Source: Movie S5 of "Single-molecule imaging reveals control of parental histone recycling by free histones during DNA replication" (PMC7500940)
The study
The authors use single-molecule TIRF microscopy in a microfluidic flow cell to follow fluorescent histones on individual DNA molecules in nucleus-free Xenopus laevis egg extracts, before and during DNA replication. No cells are filmed. Nucleosomes are built on lambda DNA (48.5 kbp) from recombinant Xenopus histones, one of the four carrying a dye. The DNA is tethered to the glass at both ends, at about 70% of its full length.

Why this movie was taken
It is one of a set comparing differently labelled histones during the licensing step, in high-speed supernatant (HSS) of eggs, before replication is started. HSS contains unlabelled native histones. Here histone H3 carries Cy5 at position 36 (H3-K36C-Cy5), shown in yellow; the DNA itself is not shown. Single panel. The movie covers 3-14 min of incubation in HSS; images were taken every 11 s, but the file has 31 frames, so the step between frames is unsure (about 22 s if evenly spaced). Scale bar 2 µm.

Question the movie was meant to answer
How do the position and brightness of labelled H3 on the DNA behave over time in HSS?

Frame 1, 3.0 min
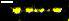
The system is a single chromatinized lambda DNA, tethered at both ends and bathed in egg cytosol. Each nucleosome wraps about 147 bp of DNA around an H3-H4 tetramer flanked by two H2A-H2B dimers. Cy5 sits on H3 at position 36, where the tail leaves the core between the DNA gyres, so the signal reports the tetramer, normally the more stably bound part of the octamer. HSS supplies ORC, Cdc6, Cdt1 and MCM2-7, which license DNA without starting replication. It also carries histone chaperones, remodellers and a large pool of unlabelled histones. The test is whether the original H3 stays put, slides, or leaves. Replacement by native H3 would read as dimming, but so would Cy5 bleaching; sliding would move a focus without necessarily dimming it.

After 3 min in HSS, the DNA still holds much labelled H3, in about six foci over roughly 8 µm. Three are strong, including those at both ends of the row; an intermediate and two weaker ones lie between them. The strong foci are broader than a single nucleosome's diffraction spot should be, so they probably contain several nucleosomes. Gaps may be bare DNA or nucleosomes with unlabelled or bleached H3. Whether H3 was lost before 3 min cannot be told from this frame.

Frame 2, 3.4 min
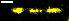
The chromatin fibre has rearranged along its length while keeping its labelled H3. The outer limits of the row hold, but inside it the pattern changes: the first large cluster spreads about 0.4 µm inward, the middle foci regroup into a weaker, ragged string, and the far cluster now reaches roughly 0.9 µm further inward, over the site of the former weak focus. The middle holds about a third less signal, yet the molecule's total is unchanged because the far and first clusters gain. That favours redistribution over net H3 loss or bleaching, although saturation undercounts a compact cluster and could exaggerate the gain when it spreads. Some H3 from the middle may have joined the far cluster, so the two groups cannot be matched exactly to the earlier foci.

This is probably mostly the DNA moving rather than histones sliding on it. A molecule tethered at both ends at 70% extension has slack, so its interior can fluctuate and bring nucleosome clusters together or apart. If one focus had moved 0.9 µm, it would have crossed nearly 4 kbp in about 22 s, much faster than the tens of bp per second or less typical of remodellers in other work.

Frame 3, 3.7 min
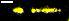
The far half of the chromatin fibre has shifted inward again, while its labelled H3 is largely retained. The inner edge of the far cluster is about 0.9 µm nearer the middle, filling what was a nearly dark gap. Its outer part has thinned, leaving a small separate focus at the old outer limit. The middle H3 has regrouped into a compact focus with a weaker neighbour, about 0.3 µm further from the first cluster, which has barely changed.

HSS histones are unlabelled, so the newly bright stretch must come from labelled H3 already present. Movement of slack DNA carrying its nucleosomes still explains this best. The small outer focus probably marks nucleosomes nearer the tether, where the DNA has less freedom. Local histone transfer cannot be excluded, and the thinned outer part could also include some H3 loss or bleaching. Two inward steps in a row do not yet distinguish steady drift from fluctuation.

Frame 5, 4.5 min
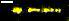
The chromatin fibre keeps rearranging, but its middle section now moves the opposite way, which favours back-and-forth fluctuation over steady drift. The middle H3 and the far cluster first merge into a nearly continuous, uneven string. By 4.5 min they have separated again, and the near edge of the middle group lies about 0.5 µm closer to the first cluster, more than undoing its earlier shift. The facing edge of the first cluster retreats in the same direction. Neighbours moving together is what slack DNA carrying its nucleosomes would produce; independent sliding would have to be coordinated and fast.

The far cluster stops advancing and divides, leaving two small foci near the outer limit, so the earlier thinning there was probably at least partly redistribution. Labelled H3 still occupies about the same total length of fibre, with no clear bulk loss. The slightly narrower first cluster could reflect compaction, minor H3 loss or bleaching; saturation hides which.

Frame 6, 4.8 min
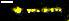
The fibre largely holds its arrangement over this interval, and its labelled H3 now resolves into smaller foci. The middle string becomes three foci within almost the same span, its near edge only about 0.2 µm closer to the first cluster. The far cluster separates into a broader inner focus and a compact outer one, while the two small foci near the outer limit stay put.

Because the foci remain near their former sites, the H3 is probably still in the same groups of nucleosomes. The thinner signal between them could mean that some intervening H3 has left or bleached, or that slack DNA was caught in a more extended state; fluctuation has produced similar breaks before. The first cluster tapers slightly but remains strong. Any loss is therefore local and modest so far, with no sign of wholesale H3 eviction.

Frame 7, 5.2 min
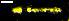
The fibre keeps its labelled H3 in place over this interval, with only local regrouping of nucleosomes. The middle string goes from three foci to two, a compact near focus and a broader neighbour, while its edge facing the first cluster stays where it was. In the far half, labelled H3 again bridges the inner and outer foci, and the first cluster regains the breadth it had lost to tapering.

These returns make permanent H3 loss or bleaching a poor explanation for the thinning at 4.8 min: bleached dye does not recover, and HSS supplies no labelled H3. Slack DNA relaxing back probably brought the same nucleosomes together. The far inner focus is now thinner and more ragged, so modest H3 loss, bleaching or spreading into the bridge all remain possible there. The dark gap beside the first cluster persists at about 0.8 µm, consistent with a stretch carrying little labelled H3 that neighbouring nucleosomes have not invaded.

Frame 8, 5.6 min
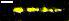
The chromatin fibre keeps its labelled H3 but gathers it again into denser groups, most clearly in the middle. There the near focus and its ragged neighbour fuse into one strong cluster about 1.5 µm long, with a small focus at its far end, while the edge facing the first cluster hardly moves. Slack DNA drawing neighbouring nucleosomes together explains this best, since HSS cannot supply new Cy5-H3.

The far inner focus, thin and ragged at 5.2 min, is again compact and bright, so that thinning was probably mostly fluctuation rather than H3 loss or bleaching. Beyond it, the outer far H3 is now thinner and newly broken by a narrow gap. Some H3 may have left or bleached there, but similar thinning has reversed before. The first cluster shifts inward by only about 0.15 µm, so the gap beside it narrows slightly yet stays dark. The overall order of H3 groups along the DNA appears preserved.

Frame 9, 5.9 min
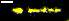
The chromatin fibre keeps its labelled H3 and the order of its nucleosome groups while its middle section relaxes slightly away from the first cluster. The near edge of the middle group moves about 0.2 µm toward the far half and its far edge about 0.1 µm the same way, so the dark gap reopens to roughly 0.8 µm. A shift of the whole group fits slack DNA carrying its nucleosomes better than independent sliding.

The middle H3 is now a thinner, more even band that absorbs the small focus at its far end, probably because the nucleosomes are less tightly gathered; slight H3 loss or bleaching could contribute. The outermost far H3, thin at 5.6 min, is compact and bright again, so its earlier dimming was mostly reversible. The narrow break beside it persists and another opens nearer the far inner focus, which may simply be DNA separating neighbouring groups.

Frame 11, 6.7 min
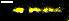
The chromatin fibre keeps its labelled H3 while the outermost far group spreads out. That group first joins its inner neighbour in one thinning band, then separates again as two faint, ragged foci. Its peak drops by more than a quarter, but its summed signal ends only about 10% lower and the whole molecule's signal is unchanged. Spreading of its nucleosomes along slack DNA therefore explains most of the fading; slight H3 eviction, exchange for unlabelled H3, bleaching or a brief rise out of the TIRF layer could add to it. The middle group gains a little signal over the same interval, so local changes elsewhere can offset small losses here.

The outer tip of the first cluster also fades while its core stays strong, perhaps because nucleosomes gathered inward, though saturation hides any exchange between tip and core. The middle group moves only about 0.15 µm toward the far half. The far inner focus tightens and then broadens again, as expected of fluctuating slack DNA. The dark gap beside the first cluster narrows and reopens, so no net spreading of H3 into it is evident.

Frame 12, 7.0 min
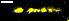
The chromatin fibre's interior swings back toward the first cluster, carrying its labelled H3 with it, and the molecule dims slightly, mainly at its two ends. The middle group moves about 0.2-0.3 µm and the far inner focus about 0.3 µm, while the next far focus moves only about 0.1 µm and the outermost group hardly at all. Motion that fades toward the far end is what slack DNA held by a tether should give; independently sliding nucleosomes would have no reason to follow that pattern.

The middle H3 changes from a nearly continuous band to a strong near focus and two smaller ones while its summed signal barely changes, so local stretching between nucleosome groups probably explains the breaks. The far inner focus becomes compact and its outer neighbour holds its signal. The outermost group loses more than a third of its signal and the first cluster about a seventh, its faint outer tip nearly gone. Total signal falls by about 8%. H3 loss, bleaching or end DNA leaving the TIRF layer could each cause this; an 8% dip at 4.8 min reversed, so it is not yet clearly lasting.

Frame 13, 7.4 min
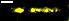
The chromatin fibre's interior swings back toward the far half, undoing the last movement while keeping the order of its H3 groups. The middle near focus and far inner focus each move about 0.35 µm, and the smaller foci between them and the next far focus move roughly 0.2-0.3 µm. The first cluster shifts only about 0.1 µm. This shared reversal again points to slack DNA carrying its nucleosomes. The dark gap consequently widens to about 1 µm, with only a faint trace of H3 left along its far edge.

The far inner H3 broadens into a ragged group, probably as its nucleosomes spread apart. The outermost group, previously drawn out and faint, contracts into a compact focus, and its outer limit retreats about 0.35 µm, leaving barely detectable signal beyond. The molecule dims again, to about 16% below its level at 6.7 min. Neighbouring groups drawing together cannot by itself lower that total, so some H3 loss, bleaching or DNA rising out of the TIRF layer must be added. The first cluster stays strong.

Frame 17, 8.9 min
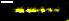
The chromatin fibre makes its largest inward swing for several minutes, bringing the middle H3 almost up to the first cluster. After little net motion until 8.5 min, the near edge of the middle group jumps about 0.65 µm, the far inner focus about 0.45 µm and the next about 0.2 µm; the outermost group barely moves. Slack DNA held at a tether fits this graded displacement better than independent sliding. The long-lived dark gap shrinks from about 1.2 to 0.3 µm while breaks widen in the far half, as if slack had passed from one stretch to the other. The gap's H3-poor DNA was therefore probably compacted or bent, rather than filled by migrating nucleosomes.

The middle H3 condenses into a strong elongated cluster, and the first cluster remains strong. The outermost H3 regains its earlier reach and is briefly brighter before fading again, so its retreat at 7.4 min was reversible. Modest loss or bleaching there remains possible.

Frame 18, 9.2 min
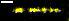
The chromatin fibre swings back toward the far half, undoing most of its last inward movement within one interval. The near edge of the middle H3 group retreats about 0.5 µm and the next two far groups shift about 0.2 µm the same way, while the first cluster's facing edge draws back about 0.2 µm. The dark gap reopens to about 0.9 µm with only faint H3 traces at its margins. The same H3-poor stretch has therefore closed and reopened, as expected if slack DNA passes back and forth along the tethered molecule rather than nucleosomes migrating into it.

The outermost H3 is clearly brighter and more compact, with a weak tip reaching further out. Since HSS adds no Cy5-H3, much of the dimming there at 7.0-7.4 min was reversible, probably from DNA spreading or rising out of the TIRF layer. The molecule as a whole does not recover with it: its total signal remains about 15% below that before 7 min, as the first cluster stays dimmer. The middle group breaks into smaller foci, but all five H3 groups persist in order.

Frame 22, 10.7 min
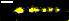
The chromatin fibre ends this interval close to where it began, with all five labelled H3 groups in the same order. The near edge of the middle group is essentially unmoved, and the dark gap beside the first cluster stays open at about 0.8 µm. In between, slack DNA probably brings neighbours together: the middle and far inner groups join by 10.0 min, as do the two outermost, and then part again. Groups that merge and re-emerge near their former sites argue against lasting H3 migration.

The first cluster broadens and its outer side regains a tapered tip, so the fading there at 6.7-7.0 min was at least partly reversible. The far inner and outermost groups are now somewhat smaller or weaker than at 9.2 min. Modest H3 loss or bleaching could be accumulating in the far half, but the outermost H3 has recovered before, so DNA fluctuation remains sufficient. Most of the original H3 is still on the DNA.

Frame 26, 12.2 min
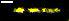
The chromatin fibre still carries all five labelled H3 groups in order after more than 9 min in HSS, while slack DNA keeps redistributing them. The gap beside the first cluster stays near 0.8-0.9 µm, widens to about 1.1 µm as the middle group thins and shifts toward the far half by 11.8 min, then shrinks to about 0.6 µm as the facing edges approach. The middle H3 is dense again, so that thinning was reversible.

In the far half, the second group spreads from a compact focus into a dimmer band over 1 µm long, nearly bridging its neighbours. Its nucleosomes have probably spread out as the DNA relaxed; some H3 loss or bleaching may contribute, but spreading alone could lower the peak. The outermost H3 is broader than at 10.7 min, which weakens my suggestion of accumulating loss there. The first cluster's faint tip vanishes and returns, so that H3, too, was only temporarily hidden or gathered in.

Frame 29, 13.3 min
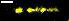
The chromatin fibre still holds all five labelled H3 groups in order after about 10 min in HSS, but its far end draws inward and several groups are less dense. The outermost H3 limit retreats about 0.3 µm by 12.5 min and does not return by 13.3 min. The two outer far groups tighten, merge by 12.9 min, then part into a dim, drawn-out band. The middle group changes least until 12.5 min, then splits into a strong near focus with a ragged, weaker string reaching toward the far inner group. That group grows broader as its near edge moves about 0.3 µm inward, and the middle group's near edge moves about 0.2 µm the same way, as expected of slack DNA carrying its nucleosomes.

The first cluster is also narrower, about 1.25 instead of 1.5 µm, and its tip has almost gone. The molecule's total signal ends about 9% lower than at 12.2 min, while the middle group nearly keeps its own. Slow H3 loss or Cy5 bleaching could cause this, although shorter dips have reversed. Without a DNA signal or a bleaching control within this movie, it supports modest loss of uncertain cause and no wholesale eviction.

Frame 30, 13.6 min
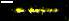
The chromatin fibre regathers H3 in its middle that looked depleted at 13.3 min, but the molecule as a whole does not regain signal. The middle group's ragged string condenses into a dense band about 1.9 µm long, continuous with the near focus, while its near edge moves about 0.25 µm toward the far half. HSS supplies no Cy5-H3, so the weakening there was reversible, probably because slack DNA had spread its nucleosomes apart.

The first cluster lengthens to about 1.35 µm without gaining signal, so its H3 is only spread further, and the gap beside it stays near 0.7 µm. The outermost H3 is slightly brighter, with its limit hardly moved. The far inner group, by contrast, loses about a third of its signal; some of its H3-bearing DNA may have gathered into the middle band, but local H3 loss or bleaching could contribute. Local recoveries thus show redistribution, while the summed signal stays about a quarter below that at 3 min, so slow general loss or bleaching remains likely. After more than 10 min in HSS, most labelled H3 still appears to be on the DNA, although saturation could hide some exchange.

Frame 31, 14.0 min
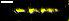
The chromatin fibre redistributes its labelled H3 once more, this time thinning the middle group and refilling the far half. The middle group keeps a strong near focus about 0.85 µm long, while its outer part fades to a faint string trailing toward the far inner group. That group becomes broad and bright almost in place, and the next far group also fills in. Because the molecule's total signal is unchanged, slack DNA probably spread the nucleosomes in one stretch and gathered those in the next, rather than HSS removing H3 in this interval.

The first cluster is visibly thinner, its peak down by about a quarter since 13.6 min and by nearly half since 3 min; as it was saturated early on, its real dimming is probably larger. The gap beside it remains near 0.7 µm. The outermost H3 is smaller again. By 14 min, all five H3 groups persist in their original order, with about three-quarters of the signal seen at 3 min. Over 11 min in HSS, this molecule thus largely retains its H3 with no clear lasting spread into the gap. The gradual quarter lost could be exchange for native H3, bleaching or DNA leaving the TIRF layer; slow exchange and short-range sliding cannot be resolved here.

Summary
Each nucleosome wraps DNA around an H3-H4 tetramer and two H2A-H2B dimers, so Cy5 on H3 reports the tetramer. Egg cytosol (HSS) adds licensing factors, chaperones and unlabelled histones, which could leave, move or replace the original H3. At 3.0 min one DNA molecule carries H3 in about six foci over 8 µm. By 4.8 min signal has shifted from the middle to the far half with no loss in total, and five groups can then be followed in order to 14.0 min. The interior swings by 0.2-0.65 µm: toward the first cluster at 7.0 and 8.9 min, back at 7.4 and 9.2 min. The middle and far inner groups tend to move together and the outer groups less, as slack tethered DNA carrying its nucleosomes should behave. Groups dim, merge and recover, but the total signal does not: it is steady to 6.7 min, about 15% lower from 7.4 min, and about 24% lower by 12.5-14.0 min. The occupied span ends near 7 µm.

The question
Mostly answered for this molecule. About three-quarters of the H3 signal remains after 11 min, in the same order of groups, with no wholesale loss. The companion movies show what loss looks like: H2A and H2B signals fall by over 90% in the same period, whereas H3 labelled at position 80 and H4 lose about a third. H2A carries the same dye, so its near-total loss is unlikely to be bleaching alone if the illumination matched. The tetramer thus stays while the dimers leave.

Positions fluctuate without lasting spread into the H3-poor gap beside the first cluster, which closed to about 0.3 µm at 8.9 min and reopened at 9.2 min. Frames about 22 s apart undersample this motion. Group identity between 3.0 and 4.8 min is uncertain. Saturation, bleaching and DNA leaving the TIRF layer prevent assigning the 24% dimming to H3 loss, and short-range sliding is unresolved.

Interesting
1. The span shortens at both ends, mostly after 7 min, and the first cluster's centre moves about 0.4 µm inward; opposite shifts exclude stage drift. The middle group's near edge also fluctuates less late on (spread about 0.2 µm before 9.2 min, 0.1 µm after). In other work, nucleosome deposition from egg extract reduces slack in tethered DNA (PMC7316503), so native histones assembling here may be tightening the molecule. Fading ends could also shorten the visible row. Moderate confidence in the shortening, low in the damping and cause. Test with a DNA stain, marked tethers and H3-H4-depleted HSS.

2. The dimming is uneven: the first cluster loses about 30% and the outermost group about half, while the middle hardly changes. Uniform bleaching alone would not predict this. H3 may leave more readily near the ends, or the end DNA may move inward or out of the TIRF layer. Low to moderate confidence, because saturation differs between groups. Test with unsaturated calibration and a buffer-only bleaching control.

3. The gap beside the first cluster persists. It could be bare DNA or DNA holding unlabelled nucleosomes. Fairly confident it is H3-Cy5-poor, unsure why. Test with labelled native histones or a second-colour H4.

